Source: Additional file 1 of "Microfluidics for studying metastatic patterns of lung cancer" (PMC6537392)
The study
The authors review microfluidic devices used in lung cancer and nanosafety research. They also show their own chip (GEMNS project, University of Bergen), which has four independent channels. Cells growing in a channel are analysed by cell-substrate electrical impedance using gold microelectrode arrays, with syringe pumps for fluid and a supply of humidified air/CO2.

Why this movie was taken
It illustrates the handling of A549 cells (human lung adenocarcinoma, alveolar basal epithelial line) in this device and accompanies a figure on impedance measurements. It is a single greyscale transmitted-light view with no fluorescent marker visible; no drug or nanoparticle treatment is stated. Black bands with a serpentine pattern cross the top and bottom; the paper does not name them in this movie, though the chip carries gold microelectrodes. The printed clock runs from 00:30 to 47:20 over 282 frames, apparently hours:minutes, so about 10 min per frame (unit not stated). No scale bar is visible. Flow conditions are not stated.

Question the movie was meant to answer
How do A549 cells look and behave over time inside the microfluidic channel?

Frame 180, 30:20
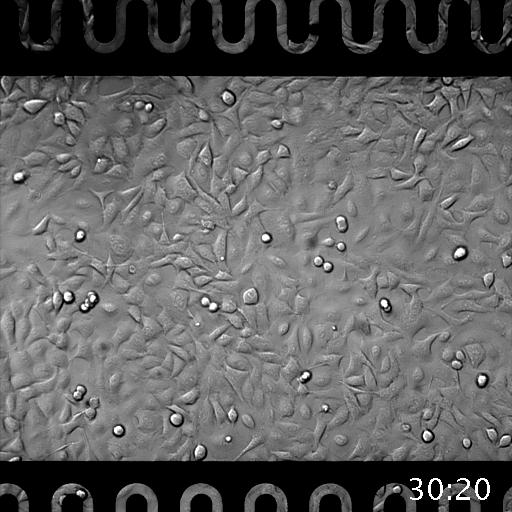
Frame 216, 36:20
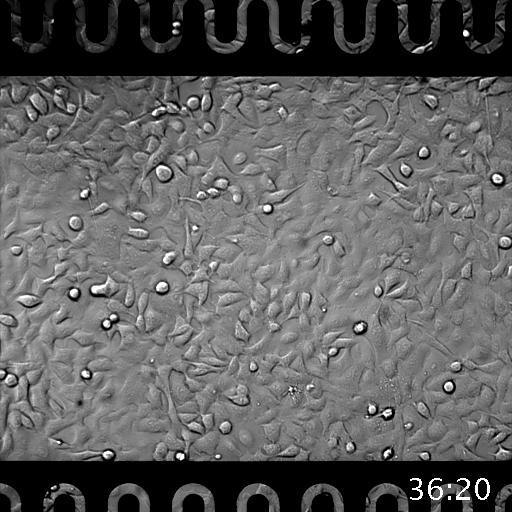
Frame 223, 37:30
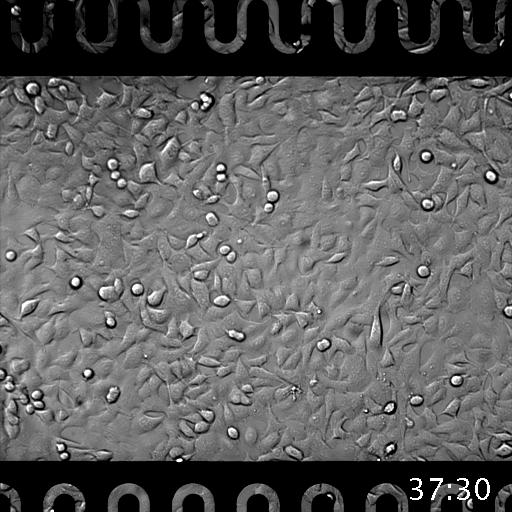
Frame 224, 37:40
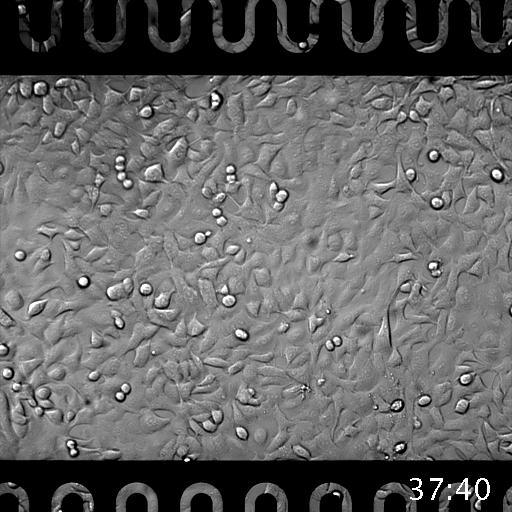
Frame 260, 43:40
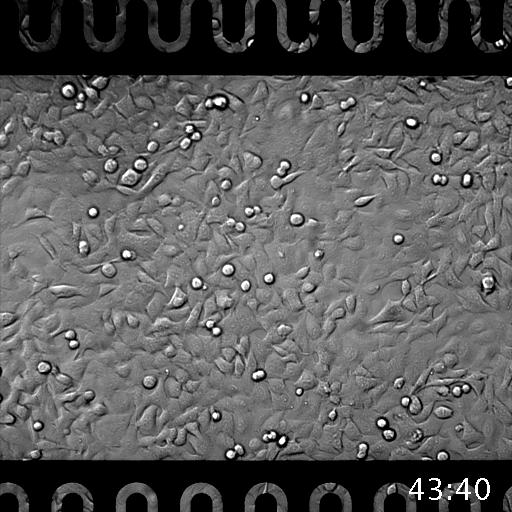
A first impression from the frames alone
Sister cells differ: one daughter re-spreads within an hour or two, the other stays a small sphere for many hours. Frames: a cell near the centre cleaves by 26:10; one daughter flattens by about 28:10 and its sister is still a sphere at 37:00. Another cell left of centre cleaves at 39:30; one daughter flattens by 40:30 and the sister is round at 47:20. A tight pair formed at 27:50 takes nearly ten hours to flatten. Knowledge: A549 daughters usually re-adhere soon after cytokinesis, and most divisions in this movie take one to two hours. Inference: mitotic arrest is excluded for these cells because cleavage was already seen. The sister difference suggests unequal inheritance of adhesion or retraction-fibre contacts, or one daughter being lifted onto a neighbour as floor runs out. The spheres drift little and some later re-spread, so they are probably tethered and alive, a reversible non-adherent state inside an adherent layer.

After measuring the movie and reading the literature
After one division, a sister stayed round
In a crowded channel of lung cancer cells, one newly divided cell flattened within two hours while its sister stayed a ball for about eleven hours; this was clear in only one of seven divisions that left long-lived balls, and in three others the two daughters closed up into one body instead.

A549 cells normally round up, cleave and flatten again within about an hour. The first reader proposed that late in this movie sister cells differ, one flattening and one staying round. The deciding tests of cause (height, spindle angle, nuclei, viability, matched density) cannot be run on one transmitted-light movie, so what follows is about what is seen.

One example is clear. A cell near the centre cleaves at 26:10. Both daughters are round for over an hour; then the lower one spreads, partly beneath its sister. The sister is followed in every frame as one small sphere until 37:20. It is the size of a fresh daughter, so it is neither an arrested mitotic cell nor a succession of cells. Around 37:30-38:10 it appears to flatten, but a dividing neighbour touches it, so that end is inferred.

It is the only one of seven divisions followed in detail that shows unequal sisters. In the pair formed at 27:50 both sisters stay round for about nine and a half hours and both then flatten, though passing cells obscure it for a while. Two more are unresolved. In three, including the reader's 39:30 example, the daughters close up into one body with no separate sister seen to flatten. These may be furrow regressions or sisters stacked upright. Two measure like one daughter just after closing, which suits stacking; later they approach the mother's size, and one flattens as a single visible cell, which suits fusion. Focus affects these sizes, and the movie cannot settle it.

In samples scored by eye, about 41 of 44 divisions before frame 143 gave two promptly flattening cells; about 2 of 44 early and 7 of 44 late closed up. Brief lags between sisters are common early too. Long sphere tracks start more often after frame 150, but these include bodies that are not daughters. Density, age and light rise together, so crowding is untested.

For the central cell, loss of floor contact is the best explanation. In Ras-activated MCF10A cells, tilted divisions leave one daughter off the substrate, and sisters re-spread unequally but recover (PMC7614879); A549 is KRAS-mutant (established knowledge). What remains new is one A549 cell with an eleven-hour lag. Re-fusing daughters in a microfluidic device are also in print (PMC3382600).

The source passages and figures examined mention only the handling of A549 cells and plot impedance. There is no second movie. I rate this a new case of a known kind.

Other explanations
1. The single sphere is both sisters together (upright doublet, or furrow regression/re-fusion): about 0.7 for the 39:30 case and the two other closing pairs; not for A, whose flat sister is visible. Evidence is mixed. For fusion: one visible cell flattens out; core size in the 39:30 case reaches the mother's; the (67,323) body later measures 8.5 px, the mother's 8.25 px; the (262,277) body reaches 8.0 px before flattening. Against fusion and for stacking: just after closing both measure 7.0 px, like a daughter, with a darker rim. Nuclei cannot be counted, and focus alters all these sizes.
2. Unequal inheritance of adhesion or retraction fibres: about 0.2 for A; no test possible here. The 27:50 pair, where both stayed round, argues against it as a general cause.
3. Dying daughter: about 0.1 for A; smooth for about 11 h and seems to re-spread. Some other long-lived bright bodies are debris or blebbing cells.
4. A succession of mitotic cells at one spot: excluded for A over 167-222.
5. Phototoxicity or ageing medium as a contributor: about 0.3, untested. The picture jumps at 144 and 224 and impedance has steps near 25 and 38-39 h, but no medium change is stated. The pair starts flattening before 224.

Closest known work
Nearest: PMC7614879 (opened at passages). Ras-activated MCF10A daughters re-spread unequally (area ratio of 2 or more in 37% of divisions; controls stay below 2 in 97.5%) because tilted spindles leave only one daughter touching the substrate; this resolves in the next interphase, and out-of-plane divisions occur in confluent monolayers. Same: one sister spreads, the other lags, reversibly. Left as new: one A549 cell with a lag of about 11 h; A549 was not found in that paper by word search.
PMC3382600 (opened at passages): HeLa squeezed to 3-7 micrometres in a microfluidic device give unequal daughters and daughters that sometimes re-fuse. Same: a chip and re-joining of daughters. Different: mostly multi-daughter divisions under compression; no long-lived round sister in the passages read.
PMC10104879 (abstract only): integrins in mitosis reduce matrix adhesion and strengthen adhesion to neighbours; related mechanism only.
PMC3742740 (abstract only): NCI-H460 lung cancer cells need integrin adhesion at the furrow to complete cytokinesis; bears on the closing pairs.

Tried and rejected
Registration found only jumps at frames 2, 144, 224 and a small slide at 197-200; none creates a sphere. Automatic linking alone was not trusted: the longest tracks are mostly the printed clock or electrode edge, and several channel tracks swap cells or follow debris. The tracker following A after 222 jumps to a neighbour's daughters, so 227-282 was discarded. Core size alone was rejected as a fusion test because it shifts with focus; outer radius was added, and the two disagree for the 39:30 case. The automated cleavage list (342 candidates) includes clock digits and touching cells and served only for sampling. A rise of closing pairs with time (about 2 of 44 to about 7 of 44) was not tested statistically and rests on unblinded scoring. A step in sphere number at the jumps: at 144 the count falls from about 12 to about 6, at 224 there is no fall, so no link to handling is claimed. Not done: free floor against round time for every division.

